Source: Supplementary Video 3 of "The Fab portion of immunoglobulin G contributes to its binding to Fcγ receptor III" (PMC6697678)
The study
The authors use high-speed atomic force microscopy (HS-AFM) and hydrogen/deuterium exchange mass spectrometry to examine how purified IgG1 antibodies, and Fc fragments made from them with papain, interact with the soluble extracellular part of human FcγRIIIa (two domains). There are no cells in the movie.

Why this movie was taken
It is one of three movies (Videos 1-3) of full-length IgG1; Videos 4-6 show Fc fragments. The three antibodies are PMF37 (human), trastuzumab (humanized) and rituximab (mouse/human chimeric). By order this one is probably rituximab, but the file does not say so. The receptor is held on nickel-coated mica by its C-terminal His tag, and antibody is in the buffer (pH 8.0, room temperature, tapping mode). There is no fluorescent marker: the orange scale is AFM surface height, with brighter normally meaning taller. The authors scored binding by the appearance or disappearance of bright spots. Single panel; the printed clock runs from 0.2 s to 111.8 s. No scale bar is visible in the frames supplied.

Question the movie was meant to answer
Does full-length IgG1 interact with the immobilized receptor, and if so, where and for how long?

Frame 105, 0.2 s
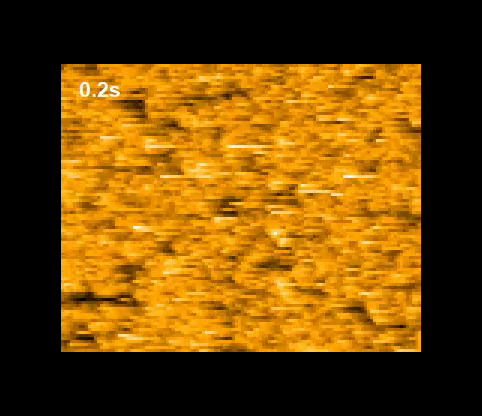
The film probes how IgG1 meets FcγRIIIa, the receptor through which natural killer cells recognise antibody-coated targets and kill them. The title card names the antibody as PMF37, the human IgG1. The receptor's two extracellular domains are tethered to nickel-coated mica by the C-terminal His tag, roughly mimicking their membrane-anchored orientation, while whole IgG1 diffuses in the buffer above. Crystal structures of Fc complexes show one receptor wedged between the two CH2 domains near the lower hinge, a contact that depends critically on the Fc glycans (PMC6784063). Affinity is moderate, so single complexes are expected to form and fall apart, probably within seconds; whole IgG also carries Fab arms that could add contacts. A captured antibody should stand above the receptors as a raised spot that persists at one place and later vanishes.

At this moment the surface is a nearly continuous, uneven carpet, probably densely packed receptors, with a few lower gaps where coverage may be thinner. Most of the tallest features last only a single scan line, which fits protein moving or touching the tip too briefly to be imaged whole, though scanning noise could look the same. A few compact patches near the centre span several lines and might be bound IgG1, but one frame cannot separate them from tall receptor clusters, so no binding can be claimed yet.

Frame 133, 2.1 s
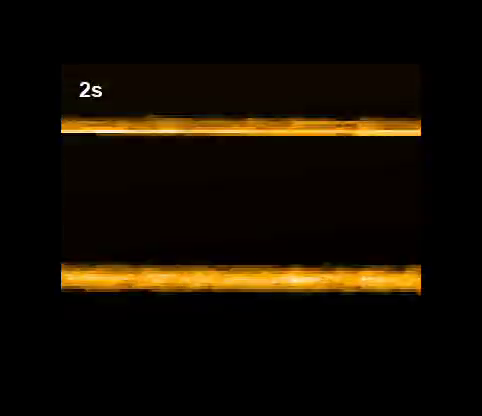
Over the first 1.6 s the receptor carpet stays in place while the protein on it flickers. Most one-line tall features are gone by the next scan, as expected for loosely held molecules or scanning noise. One compact raised patch, above and left of centre, stays at the same spot through 1.6 s on the printed clock, so it is probably anchored protein. It was already there at the start, so it could equally be a receptor cluster or a bound IgG1. The patch nearer the centre also persists but fades by about 1.5 s, too slightly to score as release. A raised patch becomes clearer at the lower edge from 0.8 s, but it is cut off by the border.

From 1.8 s the molecular relief vanishes: one scan is a smooth full-width ramp, and at 2 s height collapses across whole scan lines, leaving two bands. The tip has probably lost tracking, or the height jumped off scale. Proteins unbinding one by one would not leave full-width edges, so this says nothing about dissociation.

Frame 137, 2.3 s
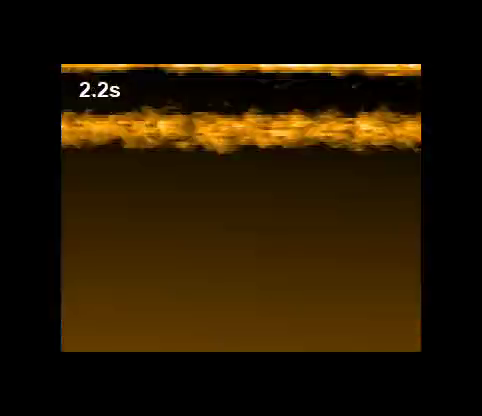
The receptor layer and any antibody on it cannot be followed over this interval, so the film says nothing here about IgG1 binding or release. Across most of the scan the height rises smoothly with no molecular relief. Neither a packed receptor carpet nor bare mica with scattered proteins should look like that, so the tip has probably lifted clear of the surface and the signal is drifting while the feedback recovers.

Only a narrow strip in the upper part of the scan, plus a sliver at the top edge, shows relief. The strip's lumpy, ragged texture resembles the earlier carpet, which suggests that protein still covers the mica where the tip briefly reaches it. The strip is too narrow to match to earlier landmarks, so the anchored patch can be called neither retained nor lost. This supports the earlier reading of lost tracking, and any dwell time spanning this gap would be unreliable.

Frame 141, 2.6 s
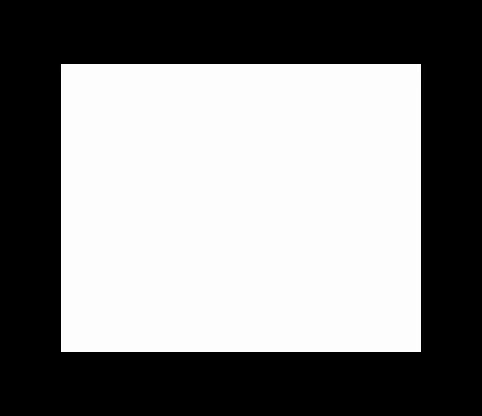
The receptors and any captured IgG1 remain unreadable, so neither binding nor release can be scored here. At 2.4 s most of the scan is still a smooth gradient without molecular relief, now falling where it had risen before. Its upper end matches the level at which the previous scan ended, which fits continued drift of a tip out of contact. Lumpy relief returns only along the lower edge, probably where the tip meets the protein layer again, and its height climbs steeply.

By 2.6 s the whole field is uniformly at the top of the scale. The surface may have moved above the displayed height range, though a blank or invalid frame is also possible. Sudden antibody coverage is an unlikely cause, because even a dense IgG1 layer should keep the bumps and gaps of separate molecules. The anchored patch's fate is still unknown, and its dwell time remains interrupted.

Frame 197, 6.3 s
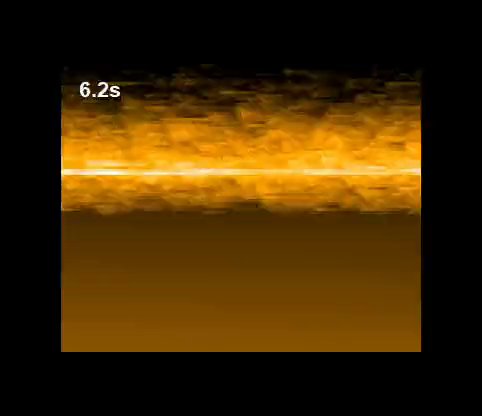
The receptors and any bound IgG1 go unrecorded for about 3.4 s, from 2.6 to 6.0 s, because every scan is the same featureless blank at the top of the scale. A real protein layer would change from scan to scan, so these frames hold no surface data. The companion film of the PMF37 Fc fragment contains the same blank, which further argues against sudden antibody coverage.

At 6.2 s on the printed clock the protein layer is partly readable again, but capture and release still cannot be scored. Lumpy, streaky relief fills roughly the upper half of the scan and resembles the starting carpet, so receptors probably still cover the surface here and were not stripped off while the tip was away.

The average level climbs to a full-width crest, then falls until relief ends abruptly in a smooth ramp. Single antibodies would make compact spots, so this pattern more likely reflects drifting height and another loss of tip contact. The drift swamps the small extra height expected of one IgG1 on a receptor. No spot can be matched to the anchored patch, so its fate and dwell time remain unknown.

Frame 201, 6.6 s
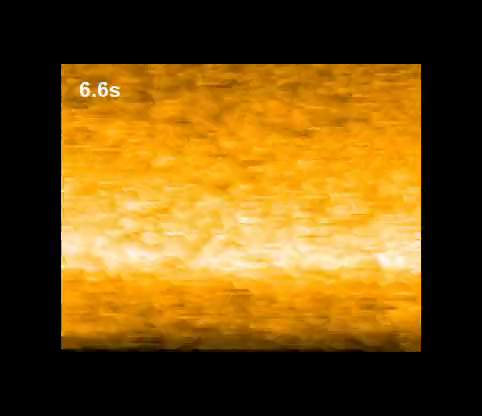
The protein layer is now traced across the entire scan, so receptors, possibly with some IgG1 among them, probably still carpet the mica after the tip's excursion. Lumpy relief already spans the field at 6.4 s and again at 6.6 s, without the smooth ramp seen at 6.2 s. This strengthens the view that the gap was lost contact rather than loss of protein.

Antibody capture still cannot be scored. A broad low band in one scan gives way to a high band at a different level in the next, each running the full width. Molecules binding or leaving independently would not rise and fall together like this within 0.2 s, so residual height drift is the likelier cause. Small rounded bumps within the high band could be single receptors, clusters or bound IgG1, but the drift exaggerates their brightness and none can be followed between scans. The original anchored patch cannot be confidently recognised, and the scanned area may have shifted.

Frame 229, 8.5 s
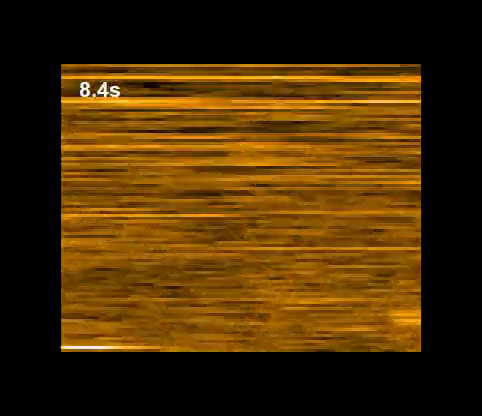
The receptor carpet has come through the tip's excursion and is readable again. From 6.8 to 8.0 s on the printed clock, densely packed bumps with small low gaps fill the field without the earlier drift bands, confirming that the protein was not stripped away. Only about half of the fine relief is shared between one 0.2 s scan and the next, probably because loosely tethered domains move and scanning adds noise, so a single gap that opens or closes cannot be scored as a molecule leaving or arriving.

One raised spot, near the lower right border, behaves differently. It stays at nearly the same place from 6.8 to 8.2 s, although its outline varies, and a faint trace remains at 8.4 s. Anchored protein would do this, and a captured IgG1 is possible, but so is a receptor cluster, because its arrival was not seen. Its fading at 8.4 s is not release: long single-line streaks that begin at 8.2 s now blur the whole carpet, indicating unstable tip tracking.

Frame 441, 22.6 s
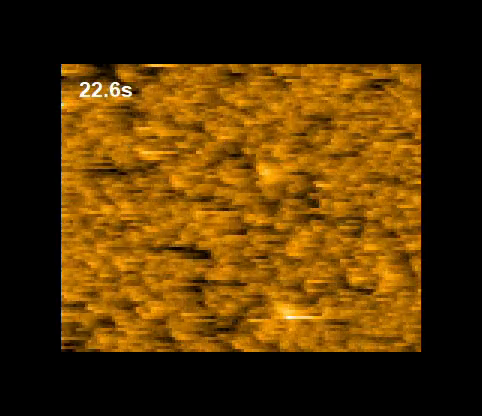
IgG1 probably begins to show as single molecules that stand above the receptor carpet for one to a few seconds, as moderate-affinity binding would predict. Streaks hide everything until 10.0 s; packed bumps and gaps return at 10.2 s. Protein at the lower right border is there again and flickers until about 14 s, so it may have outlasted the failure.

Two compact spots near the centre can be timed on 0.2 s scans. The right one appears at 14.4 s and is gone after 15.8 s, about 1.4 s. The left one lasts from about 13.6 to 17 s with one small step. From about 16 to 18.5 s the whole surface slides right by roughly one spot width, so positions must be read relative to neighbouring gaps. Spots right of centre (18.6 to 19.6 s) and near the right border (18.4 to 20.4 s) also come and go.

The spot near the centre at 22.6 s arrived at 21.6 s and sits away from the one at about 20 s, so these were probably two captures. A low spot, present from 21.8 s, trails into one-line streaks, as a tall or loosely held protein would. All are candidates only: moving receptor clusters could look alike.

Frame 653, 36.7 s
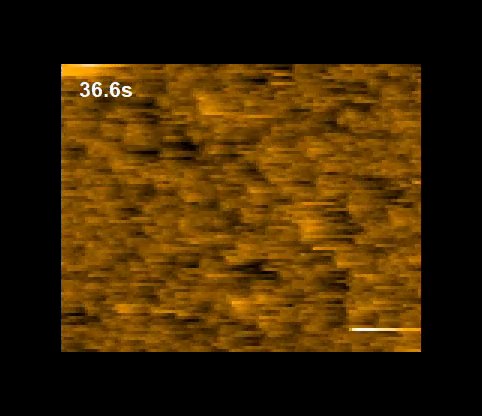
Raised molecules on the receptor carpet now stay long enough to suggest IgG1 held for several seconds. The low spot, interrupted briefly near 23.5 s, then stands at nearly the same place on the surface in most scans until 30.6 s, about 7 s. It does not leave cleanly: raised protein sits about one spot width to the left from 31 to 32 s and a further width left from 32.2 s, where it remains at 36.6 s. An antibody transferring between neighbouring receptors would fit, as would a second antibody or a moving receptor cluster.

Near the centre, occupation comes in bouts. Protein stands there from 21.6 to 24.2 s (about 2.6 s), is absent for about half a second, returns from about 25 to 25.6 s, then appears one width lower from 26.6 to 27.6 s. Almost the same spot is occupied again from 32.0 to 34.8 s. Release and rebinding at one receptor or close neighbours would give this pattern, though a flexing antibody could too. Two adjacent spots at the upper left last about 2.4 and 3 s.

The surface slides slowly, by about a third of a spot width over the first 8 s, which does not explain these steps. The whole-field dimming at 24.8 and 36.6 s is a height-scale shift, not protein loss.

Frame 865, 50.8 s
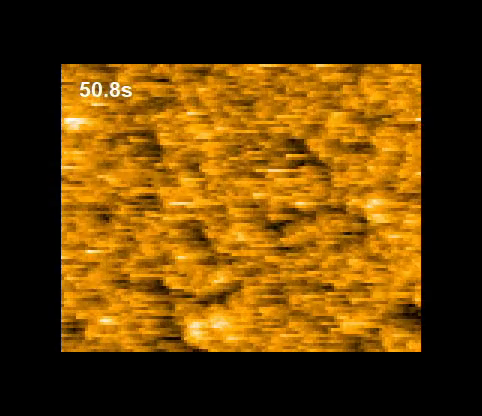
One molecule or cluster now stays raised far longer than the rest, while another probably switches between two neighbouring receptors. Low in the field, left of centre, raised protein stands at one place on the surface in essentially every 0.2 s scan from 32.2 s to 50.8 s, including the dim 46 s scan. Its shift down and left matches the slow slide of the whole carpet, so this is more than 18 s at one site. That is long for a single moderate-affinity complex, so a receptor cluster, a tightly held IgG1 or rapid replacement at a crowded site are all possible. It becomes broad and two-part at 50.8 s.

Right of centre, one tall feature alternates between two positions about one to one and a half spot widths apart: the first at 36.6 to 37.8 s, the second at 38.0 to 39.2 s, the first again until about 40.4 s, the second briefly near 40.7 s, then the first from 41.2 to 42.4 s, when it ends. The two are mostly occupied one at a time, as expected of one IgG1 passing between adjacent receptors or swinging its Fab arms, held for about 6 s in all. Tip pushing could also drive it. A spot farther right at 44.0 to 44.6 s is a separate, brief contact.

Part of the brightness at 50.8 s is a field-wide height-scale change, so it does not mean more antibody bound everywhere.

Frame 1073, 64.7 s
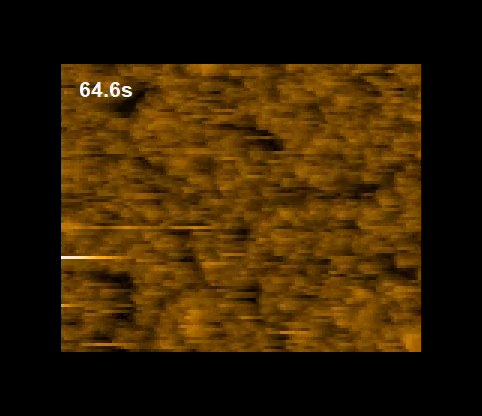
The low site left of centre holds raised protein for most of this interval, now with interruptions. It remains raised without a break to about 55.2 s, including the dim 53.2 s scan, weakens, stands again as a compact spot from 56.4 to 59.0 s, is faint or absent until about 61 s, and is raised once more from 61.2 s into the dim 64.6 s scan. Relative to the carpet these bouts fall within about one spot width of each other. The carpet itself slides left by roughly a tenth of the field width over these 14 s, so the leftward shift is mostly drift. Repeated binding at a favoured receptor would fit, as would a captured antibody flexing its Fab arms or a receptor cluster changing height.

Elsewhere contacts look brief. A second spot above the low site stands only from 57.4 to 57.8 s, about half a second if it is a single antibody, and the flickering right-edge spot is last seen near 53 s. From 62.2 s raised protein recurs at the left border, cut off by it. The dimming at 64.6 s accompanies a very tall streak that probably stretches the height scale, so it does not show widespread release.

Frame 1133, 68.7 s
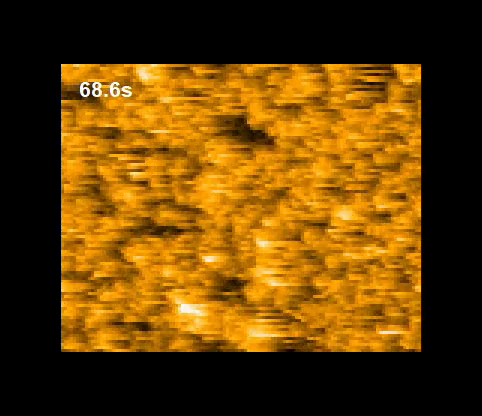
The low site left of centre holds raised protein again, as renewed IgG1 binding there would, and scans about 0.7 s apart now time it better. The faint rise at 64.6 s barely exceeds its neighbours from 65.4 to 66.6 s, becomes a tall two-part feature at 67.4 s, stays as a mound at 68 s, and is compact and tall at 68.6 s. Its rise within one scan, beside a carpet gap that keeps roughly its place, favours a local change over view drift. One antibody shifting between flat and upright postures, a new capture, or a moving receptor cluster would all fit.

Near the lower edge, right of centre, raised protein at 66.6 and 67.4 s probably recurs at 68.6 s slightly to the left. A spot just right of centre shows only at 67.4 s, suggesting a contact under about 1.5 s. Several small spots in the middle are new at 68.6 s, so they are candidates without a dwell time. Dim scans at 65.4 and 68 s again carry tall streaks, supporting a stretched height scale over release.

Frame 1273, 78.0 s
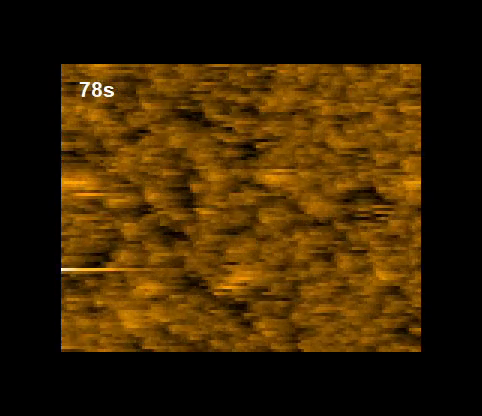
IgG1 probably captures a receptor at the left border, where the arrival is sharp. Nothing stands there from 68.6 to 70.6 s; raised protein appears at 70.8 s and recurs in nearly every scan to 78 s, weaker only in that dim last scan. If it is one antibody, it has stayed at least 7 s. The border cuts it off and the tip leaves a trail behind it, so its size is uncertain, but the carpet slides outward at this border, so protein drifting into view is unlikely.

The low site holds raised protein through 73.4 s, then spreads and dims at 74.8 s, recovers somewhat at 76.4 s and is barely distinct at 78 s. It shifts left by about two spot widths, far more than the slow slide of the carpet, which suggests local movement, such as a flexing antibody, rebinding at neighbouring receptors, or a loosened cluster.

Near the centre, a second capture is well timed: the carpet is low there through 77.4 s, and a compact spot stands from 77.6 s and is still present at 78 s.

The mid-field spots of 68.6 s are gone by 70.2 s, as brief contacts would be. Spots inward of the left patch at 74.8 and 76.4 s differ in position, so separate captures or short hops both fit. The dim 78 s scan again carries a tall streak, so weaker spots there cannot be scored as release.

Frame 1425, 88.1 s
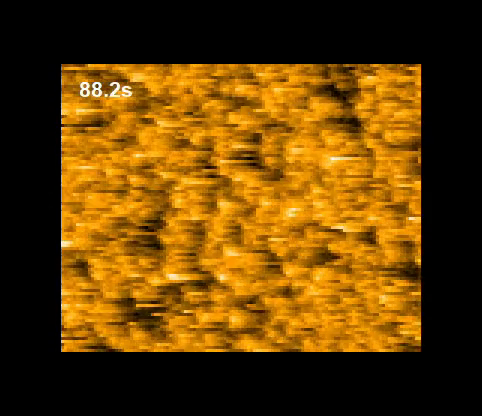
Two candidate captures end here with both arrival and departure timed. At the left border, the raised protein that came at 70.8 s stands through 80.2 s, so its weakness at 78 s was not release, and it is gone at 80.4 s. A single antibody would have been held about 9.6 s. The carpet slides outward by only about half a spot width meanwhile, so the inner part should still be in view, and release or flattening fits best.

Near the centre, the spot that arrived at 77.6 s holds one place on the surface until about 84.0 s, including the dim 83 s scan, shifts about one width up and right by 84.4 s, and is gone by 84.6 to 84.8 s: roughly 7 s for one antibody, perhaps ending in a hop before release.

The spot farther left from 84.8 s is a different event. It stands about three spot widths away while nearby gaps keep their places, so drift did not carry the first one there. It wanders over one to two widths until about 87.2 s, as a mobile antibody passing between receptors might, and is not distinct by 88.2 s.

The paired low spots at 84.8 s are gone by 86.4 s, as brief contacts would be. The brighter carpet at 88.2 s is a height-scale change.

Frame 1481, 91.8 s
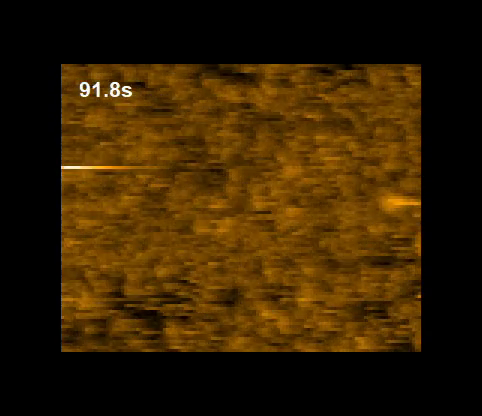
IgG1 contacts look mostly brief here, with antibodies probably touching a receptor and leaving within a fraction of a second. A compact raised spot right of centre at 88.8 s spans several scan lines, so it is not a single-line flicker, yet it is absent in the scans at 88.6 and 89 s. If it is one antibody, it was held for under about 0.4 s. A broad patch lower on the right at 89.2 s also fills only one scan. A taller spot near the lower right corner stands at 89.2 and 89.4 s, where the carpet was low at 88.8 s, and is not distinct there afterwards, a contact of under about a second. Loosely held protein nudged by the tip could look similar.

Few tall, multi-line spots stand out from 90 to 91.2 s. At 91.6 s a new mound rises at the right border and at 91.8 s outstands the carpet even though a tall streak has probably stretched the height scale. Nothing as tall stood at this place up to 90.8 s, though weaker relief from 91.2 s may be its start, so it is a candidate capture whose arrival is timed to within about half a second.

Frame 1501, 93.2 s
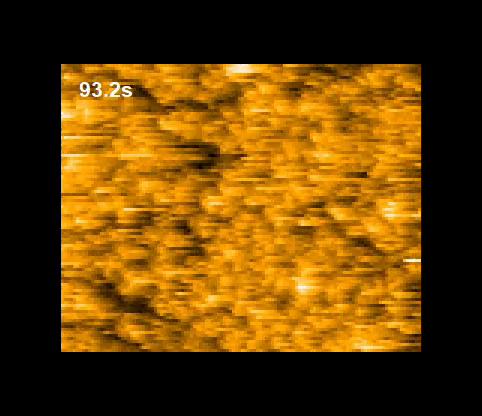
Two raised molecules near the right side now hold their places across successive 0.2 s scans, as IgG1 captured for a second or more would. The right-border candidate, present since 91.6 s, recurs at 92 s, thins to streaks at 92.4 and 92.6 s, then stands as a mound slightly inward and lower through 93.2 s. If it is one antibody, it has stayed at least 1.6 s, and the streaky phase may be its Fab arms swinging under the tip. Release and capture by a neighbouring receptor would also fit.

Low in the field, right of centre, raised protein is not distinct at 91.4 and 91.6 s but stands from 91.8 to 93.2 s in nearly every scan once the stretched height scale of the dim 91.8 s scan is allowed for. Its height is modest, so a receptor cluster remains possible. At the top edge, protein appears at 92.8 s and stays to 93.2 s, cut by the border. Spots above centre at 92.8 and 93 s differ in position and are gone by 93.2 s, like brief contacts.

Large carpet gaps recur in roughly the same places, arguing against strong view drift. The overall brightening is a height-scale change.

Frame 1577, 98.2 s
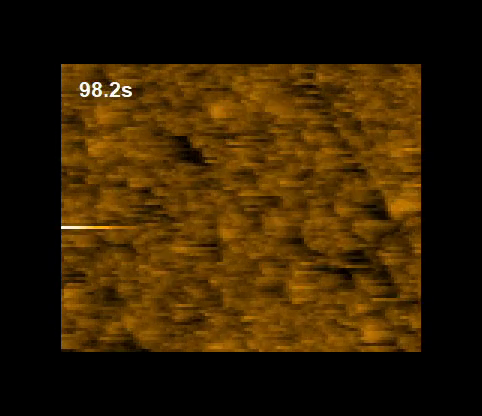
IgG1 probably leaves and returns at the receptor near the right border rather than staying there. The first bout lasts from 91.6 to 94.4 s, about 2.8 s. The same place on the surface is low from 94.6 to 95.2 s, while raised protein stands separately at the border. It is raised again, less steadily, from 95.4 to 96.8 s, low from 97.0 to 98.0 s, and rises once more at 98.2 s even though a tall streak has stretched the height scale. Short captures at one receptor would give this pattern, as would an antibody moving between neighbours or a receptor cluster changing height.

The steadier molecule is the low one right of centre. It keeps its place on the slowly sliding carpet from about 91.8 s through 98.2 s in most scans, at least 6 s if it is one antibody, although it stands only modestly above its neighbours.

At the upper left, raised protein shows at 94 s, is unclear near 94.8 s and returns from about 95.2 s. At about 96.6 s the tall feature is nearly one spot width lower, and it recurs there, only faintly in the dim 98.2 s scan, suggesting repeated capture, a hop or flexing Fab arms.

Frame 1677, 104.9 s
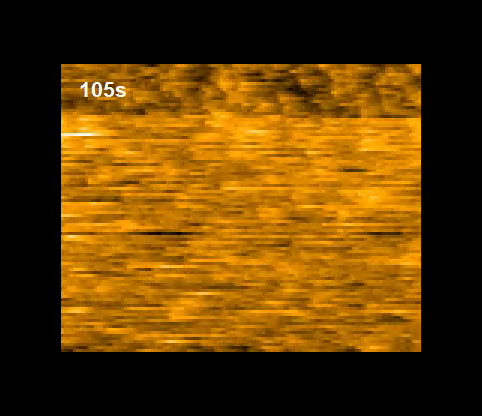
IgG1 probably revisits the receptor near the right border before tip tracking fails. That place on the surface is low from 98.6 to 100.2 s, raised from 100.4 to 101.6 s, low from 101.8 to 102.4 s and raised again from 102.6 s. The gaps last up to 1.6 s, far longer than one missed scan, so this is better read as separate bouts than as one antibody held since 91.6 s. A receptor cluster rising and flattening could look alike.

The low molecule right of centre, raised since about 91.8 s, is last clear near 100.4 s, giving a dwell of roughly 8.5 s if it is one antibody. Near the lower left corner, nothing distinct stands at 99.2 to 99.6 s, raised protein holds its place from about 99.8 to 103.2 s and is lost by 103.6 s, a dwell of about 3.5 s. Above the main carpet gap, tall protein appears near 101.2 s and recurs to about 104.2 s, edging left by less than its own width. The upper-left site flickers until about 101 s.

At 105 s the height jumps along one full-width edge and streaks replace most bumps, so the tip has probably stopped tracking properly. This is neither mass binding nor release.

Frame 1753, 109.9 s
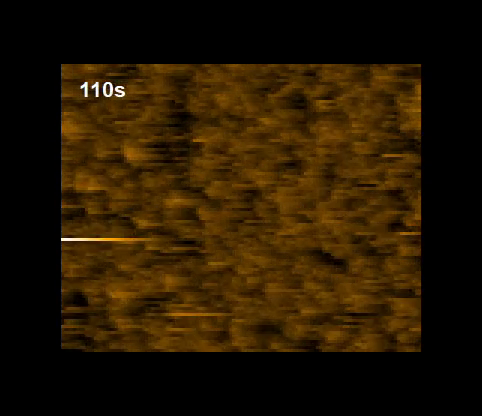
The receptor carpet survives the tracking failure, and a raised molecule appears to be held through it. Packed bumps and gaps are back by 105.4 s on the printed clock, so the 105 s jump was not protein loss.

On the right, the protein that rose at 102.6 s stands at the same place on the surface after the break, at 105.4 and 106 s, recurs through 108.4 s and is gone by 109.0 s. One antibody would have stayed about 6 s, the longest bout at this site. Only one scan is badly corrupted, so a long absence could not have been hidden there. The place lies above a recurring carpet gap and matches, within a fraction of a spot width, the right-border site occupied from 91.6 s, so the same receptor or cluster may have been used repeatedly. A cluster changing height could look alike.

At the upper left, tall protein at 107.4 s becomes a streak farther left at 108.4 s, then a compact spot at 109.2 s that persists at 110 s. It ends up across a low gap from where it began, so hopping or a second capture fits better than drift. The dim 110 s scan carries a tall streak, again suggesting a stretched height scale rather than release.

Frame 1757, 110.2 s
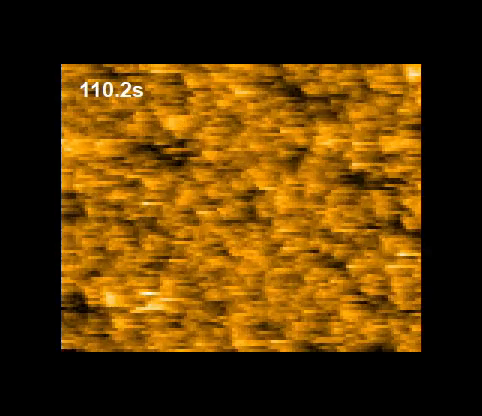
IgG1 probably continues its short contacts with the receptor carpet, and the carpet itself is intact. The field-wide brightening within 0.2 s is the height scale recovering once the tall streak is gone, so it is not mass binding. Low gaps near the lower left border and right of centre keep roughly their places, which argues against a large view shift.

At the upper left, the compact spot that persisted at 110 s is no longer distinct. Raised protein now stands above and to the right, where the upper part of the low gap lay one scan earlier. Hopping to a neighbouring receptor, a new capture, or rearranging receptors would all fit. Near the lower left gap, a small mound with one-line streaks beside it now outstands the carpet, perhaps an antibody with mobile Fab arms. Weak relief there at 110 s means its arrival cannot be timed. A spot at the upper right corner is cut by the border. None of these has a dwell time yet.

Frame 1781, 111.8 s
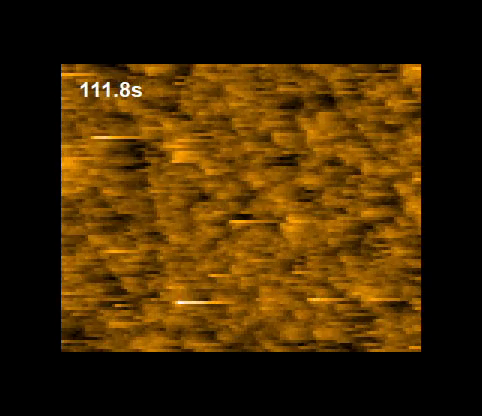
IgG1 probably stays in contact with receptors to the end of the film, one antibody more steadily than the others. Raised protein at the upper right corner recurs in every scan from 110.2 to 111.6 s and is only faint at 111.8 s. If it is one antibody, it stayed at least 1.4 s. The border cuts it off, and tall streaks dim the last scan, so its end is not timed.

At the upper left, protein beside the carpet gap stands very tall at 110.6 s, weakens, forms a spot again at 111.4 s, is indistinct at 111.6 s and returns as a mound at 111.8 s. An antibody flexing its Fab arms would fit such quick changes, as would rapid rebinding or receptor motion. The lower-left mound also flickers and shifts, giving no measurable dwell.

Overall, the film fits repeated IgG1 captures lasting from a single 0.2 s scan to roughly ten seconds, some returning to the same place on the slowly sliding carpet, but height alone cannot identify the antibody or the contact site.

